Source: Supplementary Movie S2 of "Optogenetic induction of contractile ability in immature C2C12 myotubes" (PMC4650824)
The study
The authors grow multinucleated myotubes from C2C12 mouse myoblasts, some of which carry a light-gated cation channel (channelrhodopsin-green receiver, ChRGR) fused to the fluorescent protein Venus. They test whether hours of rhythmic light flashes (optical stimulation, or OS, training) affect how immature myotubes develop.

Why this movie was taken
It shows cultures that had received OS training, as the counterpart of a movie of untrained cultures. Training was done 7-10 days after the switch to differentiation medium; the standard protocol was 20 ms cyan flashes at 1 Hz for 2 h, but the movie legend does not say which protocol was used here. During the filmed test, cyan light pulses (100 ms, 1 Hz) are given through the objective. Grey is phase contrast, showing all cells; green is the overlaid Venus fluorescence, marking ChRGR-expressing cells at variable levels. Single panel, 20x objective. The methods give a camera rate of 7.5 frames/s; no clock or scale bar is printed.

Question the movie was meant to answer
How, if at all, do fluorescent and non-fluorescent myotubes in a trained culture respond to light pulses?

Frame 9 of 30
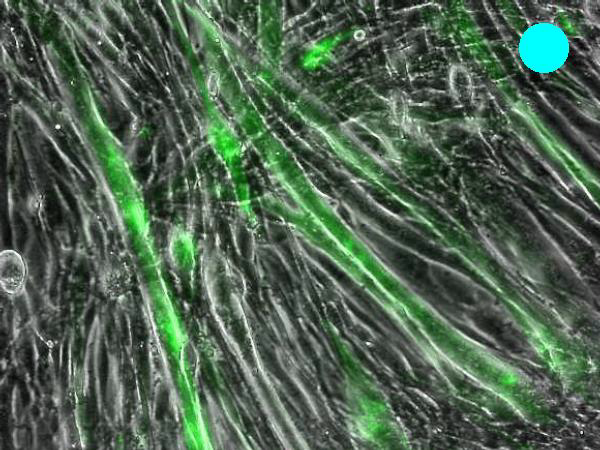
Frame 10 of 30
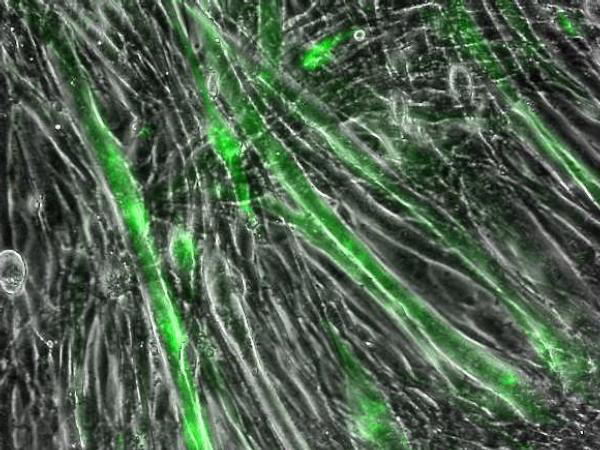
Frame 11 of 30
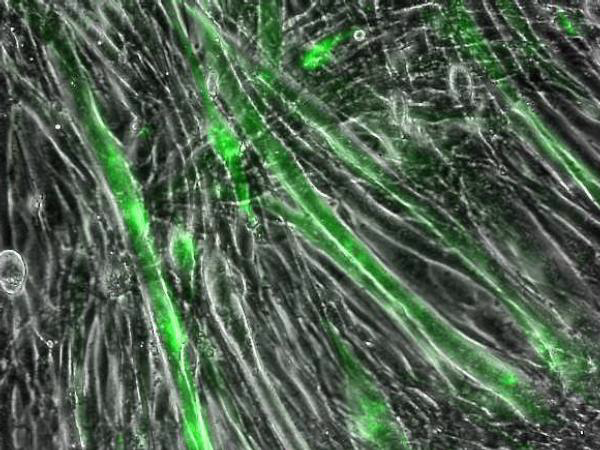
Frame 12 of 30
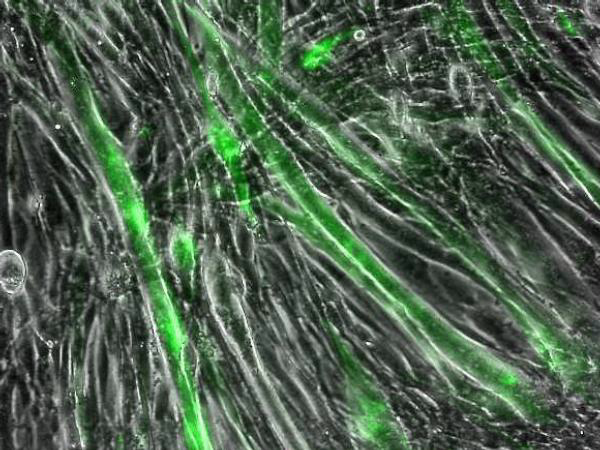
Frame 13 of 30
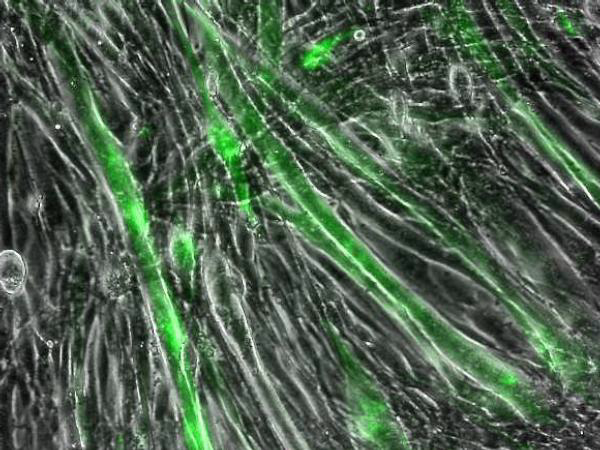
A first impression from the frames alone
Relaxation has a shoulder: a near-plateau, then an abrupt collapse of shortening. Frames (as measured in the notes): shortening goes from about 5% to 4.3% to 4% over frames 10-12, drops below 2% in frame 13, then creeps toward 1%. A single exponential decay would be steepest at the start; this is slow, then fast, then slow. Known from other work: intact skeletal fibres can relax with a slow phase that ends at a shoulder, after which sarcomeres become non-uniform and relaxation accelerates. Inference: this myotube may already show that cooperative, sarcomere-like behaviour. Alternatively, the 100 ms light may trigger more than one action potential or prolong calcium release, or an adhesion may slip. The second twitch also holds its peak over frames 17-18 and is near 2% by frame 20, but the stale frame 19 hides the drop itself.

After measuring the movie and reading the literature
Two stretches of one myotube relax in turn
After one light flash, one branched muscle cell kept most of its shortening and then let go quickly, and during that hold its upper stretch was already lengthening while its lower stretch was shortening again.

What limits this comes first. It is one cell in one movie. No calcium, force, striation or faster recording exists to test a cause, and one key frame is a duplicate: frames 11 and 19 are byte-identical, and I could not tell which is original.

The forked, channel-expressing myotube does hold its shortening and then let go. From frame 10 to 15, fork-to-trunk shortening is 9.3, 8.2, 7.5, 3.5, 2.3 and 1.8 %. The loss from frame 12 to 13 exceeds the loss over the previous two frames in 14 of 14 trackings. A single exponential misses frame 12 by 2.5 points; a smooth sigmoid fits, with or without frame 11. Irregular timing is unlikely, because neighbouring cells relax steadily over these frames. The shoulder is fully sampled in one of two twitches.

The hold hides an exchange. From frame 10 to 12 the upper stretch falls from 11.1 to 6.1 px of shortening while the lower rises from 2.5 to 4.8 px, in 40 of 40 trackings of this cell, and along three rows across its width. This is the only relaxation in which it can be tested. Without frame 11 the re-shortening rests on frame 12. In twitch 2 the lower stretch shortens early and is drawn out as the upper peaks (4.3 to 3.2 px); in twitch 1 that pull-out is barely visible.

I infer that unequal stretches in series pull on each other and weaken at different times. In favour, the collapse is sharper for the whole cell than for the upper stretch alone, where it passes the same criterion in only 11 of 40 trackings. Against, the upper stretch still speeds up by itself, and sharpness falls by 8-10% during contraction, so tilt or thickening may contribute. Rounded relaxation in other cells and a photocurrent that lasts as long as the light suggest that the 100 ms flash also prolongs activation. Sarcomere-level cooperativity is not shown.

The left myotube and the untrained movie move too little to test. The paper scores cells as contractile or not and, in what I read and viewed, gives no relaxation curves. The nearest known result is yielding of one sarcomere population at the end of slow relaxation in adult muscle. What is left as new is a cell-scale version in one cultured myotube. Fast filming of marked segments with calcium, at 5, 20 and 100 ms flashes, would decide: exchange predicts opposite length changes at every flash length; prolonged activation predicts a hold that scales with the flash.

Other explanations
1. Prolonged activation by the 100 ms flash, then one smooth sigmoid fall (about 60% that it contributes; not exclusive). For: sigmoid fits; other cells are rounded too, for example right-hand myotube 0.97, 1.01, 0.71, 0.40, 0.20; photocurrent lasts as long as the light (Fig 2A). Against as sole cause: it does not by itself give opposite length changes in two stretches. Test (shorter flashes) not possible here.
2. Myofilament shoulder ended by sarcomere yielding, as in tetanised muscle (about 10%). For: shape and regional exchange. Against: known for force at near-fixed length about 20 ms after the last stimulus; here it is length over hundreds of ms, with no sarcomere view.
3. Adhesion slip (about 5%). Against: the next twitch is as large or larger. For: a residual shortening of about 1-2% remains.
4. Timing or duplicate artefact (about 5% for the shoulder, about 15% for the re-shortening). The duplicate is real; the shoulder survives dropping frame 11, and other cells move smoothly through frames 11-13.
5. Tilt, thickening or focus change mimicking axial shifts (about 15%). Sharpness does fall about 8-10%, in both stretches.
6. Two apposed cells rather than one (about 15%). Three rows across the width agree, which speaks against a side-by-side split but not an end-to-end one.

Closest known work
Nearest: PMC11929500 (passages opened). Mouse fast muscle: a slow phase of relaxation ends at a force shoulder when one sarcomere population yields and lengths redistribute, reproducibly. Same: slow then fast, one region lengthening against another. Differs: tetanus, force, whole adult muscle, X-ray sarcomere lengths, about 20 ms. Left as new: the exchange seen as whole stretches of one immature cultured myotube in a light-evoked twitch (1 cell).
PMC7932984 (passages opened): slow then fast force decay in myofibrils, begun by sarcomere 'give'; credits Huxley and Simmons 1970 and Edman and Flitney 1982 (not opened). Differs: force at controlled calcium.
PMC10427763 (passages opened): optogenetic myotubes with displacement curves split into acceleration and relaxation; mentions heterogeneity of contraction along the cell. No shoulder or exchange in the passages read.
PMC5593883, PMC3441610 (passages opened): C2C12 calcium; no relaxation shape found there.

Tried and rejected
Normalised-correlation tracking locked to whole pixels and was replaced by least-squares patch tracking. Dating the duplicate frame by slow background change failed its controls. Strain in a middle-to-lower window (110-185) was noisy from patch to patch, so point-to-point lengths were used. Interleaving the two twitches to claim a collapse within 67 ms was dropped: the second twitch is larger and starts from residual shortening. Looking for the exchange in the left myotube found too little motion to test.

